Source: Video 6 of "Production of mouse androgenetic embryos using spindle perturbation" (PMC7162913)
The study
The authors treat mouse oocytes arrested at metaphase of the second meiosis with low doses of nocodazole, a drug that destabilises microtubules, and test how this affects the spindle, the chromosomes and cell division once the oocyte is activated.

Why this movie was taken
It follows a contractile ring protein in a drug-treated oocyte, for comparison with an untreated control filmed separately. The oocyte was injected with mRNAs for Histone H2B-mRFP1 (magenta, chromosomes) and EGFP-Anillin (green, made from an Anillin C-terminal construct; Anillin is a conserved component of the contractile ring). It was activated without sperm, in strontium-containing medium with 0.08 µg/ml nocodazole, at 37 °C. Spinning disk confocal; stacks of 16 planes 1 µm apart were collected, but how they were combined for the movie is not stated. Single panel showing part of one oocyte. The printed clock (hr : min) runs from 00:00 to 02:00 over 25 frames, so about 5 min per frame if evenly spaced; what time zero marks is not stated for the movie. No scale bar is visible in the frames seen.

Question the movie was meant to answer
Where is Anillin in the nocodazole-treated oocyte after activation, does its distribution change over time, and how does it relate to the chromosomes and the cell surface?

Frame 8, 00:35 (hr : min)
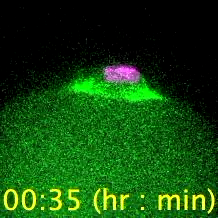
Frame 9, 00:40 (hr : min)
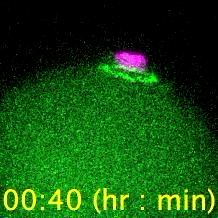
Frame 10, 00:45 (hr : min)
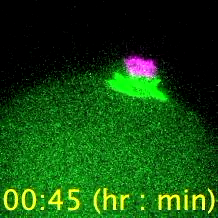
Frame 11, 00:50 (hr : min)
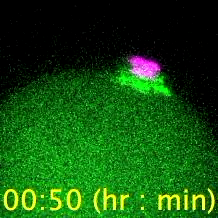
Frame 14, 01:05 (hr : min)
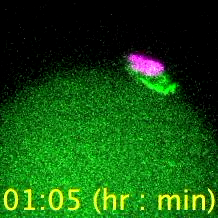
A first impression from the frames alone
Anillin collar forms and narrows below all of the visible chromatin, so the egg may discard its whole genome. Seen: from collar onset every visible piece of H2B lies on the outer side of the EGFP-Anillin band. No second set appears in the imaged part of the egg, and the chromatin ends as one mass just outside the egg margin. Known: the ring normally passes between two separated sets, so one stays in the egg. Inference: with weakened microtubules the ring is placed relative to the cortical chromatin as a whole, not to a midzone between sets. Division would then yield an egg without chromosomes. Closure is not shown, and only part of the egg and a 16-plane stack were imaged.

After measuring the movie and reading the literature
Drug-treated egg pushes out all its visible chromosomes
In one mouse egg whose spindle was weakened by a low drug dose, the division ring formed beneath the undivided chromosomes and all the DNA that could be seen ended up outside the egg, which is a main result of the source paper itself.

Three things cannot be tested here: whether the polar body is fully cut off, whether a single chromosome stays in the egg, and what places the ring. The claim that remains is about position and outcome.

An activated mouse egg normally separates its sister chromatids, keeps one set and pinches off the other. In this nocodazole-treated egg the first reader saw the Anillin collar form on the egg side of all visible chromatin.

That is there, in the one drug-treated oocyte with this label. A single large mass is present in 25 of 25 frames. The collar is absent in frames 1-7, spans 93 px at frame 8 and 18 px by frame 16. In all 7 frames where a strict mask found it, every chromatin pixel lay outside its mean radius. Cytoplasmic green beside the mass falls to background by frames 23-25, as expected if the mass has left the egg. No half-set is hidden in the imaged part: a half-strength copy gives z = 32, the movie 2.1-3.5 in 24 of 25 frames.

Some measurements go the other way. Frame 22 holds a spot of z = 8.2, as strong as a tenth of the mass; it is grey and lasts one frame, so probably not chromatin. Part of the mass falls inside a poorly fitted egg circle in frames 18-25. From frame 17 the Anillin remnant is beside the chromatin, not under it.

In the other movies, 3 of 3 drug-exposed oocytes keep one mass and 3 of 3 controls form two sets. Exit is clear in Video 1 right and Video 2, but not measurable in Video 5, where I rely on the authors' outline. Anillin under the drug has no second movie.

All this is the paper's own result. It says of this movie that Anillin formed a ring 'not around the spindle equator, but at the neck region of the protrusion', and that the polar body contained all oocyte chromosomes. Fig 3h is this oocyte and Fig 4 the model. At this dose 44 of 66 fertilised zygotes lacked a maternal pronucleus; 22 of 66 did not follow this course.

The nearest other papers opened are goat oocytes that cut off a drug-induced protrusion with the chromosomes, mouse eggs that protrude over chromosomes in nocodazole, and worm oocytes that extrude chromosomes without segregating them. Nothing is left as new. Placement by chromatin alone stays possible, but the authors propose PRC1 on remaining microtubules, and neither is tested.

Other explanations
1. A few chromosomes left behind: for, Multi-mPN class 9 of 66 at this dose, sensitivity does not reach one chromosome, grey spots in frame 22; against, those spots last one frame and are raised in all channels. About 8%.
2. Second set outside the imaged depth or field: for, whole egg not imaged; against, no half-set in the imaged part, no separation before the collar, 16 planes chosen to cover the entire spindle, one mass in whole-egg Video 2. About 3%.
3. Protrusion regresses later: for, closure not seen and the movie ends at 2 h; against, flank green stays at background in frames 23-25 and Video 2 ends with a polar body. About 4%.
4. Projection makes a mass above or below the egg look outside it: against, the side flank loses cytoplasm signal over time and bright-field Video 2 shows a polar body, in another oocyte. Under 2%.
For ring placement: chromatin-induced polarity alone versus PRC1-bearing microtubules; no movie here decides.

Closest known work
PMC7162913 (opened; the source): same oocyte, same observation, same outcome. Nothing is left as new.
PMC2938347 (opened, passages): goat oocytes; demecolcine protrusion with the condensed chromosomes is cut off as Pb2 after ionomycin and CHX. Same outcome; species, drug and label differ.
PMC3179692 (opened, passages): activated mouse eggs; cortical protrusion over the chromosomes persists after nocodazole (10 uM in its bead-injection methods). Same protrusion; no Anillin collar in the passages read.
PMC7571700 (opened, passages): C. elegans klp-18 oocytes form a ring and extrude chromosomes without segregation. Same principle, genetic, worm.
PMC3953396 (abstract only): porcine demecolcine protrusion holding the chromosome mass, removed by hand.

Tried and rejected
Band intensity over time: saturated and jumpy. Fitted-circle radius as a distance: R varies by about 25%, replaced by the flank test. Frame 22 spots as left-behind chromosomes: grey and single-frame, so unlikely, but kept as a measurement against. My earlier statement that the mass moves out in Video 5: withdrawn as a measurement. Verdict on the interpretation lowered from supported to partly supported, since cause and abscission are untested. Five searches gave no reason to call it new.

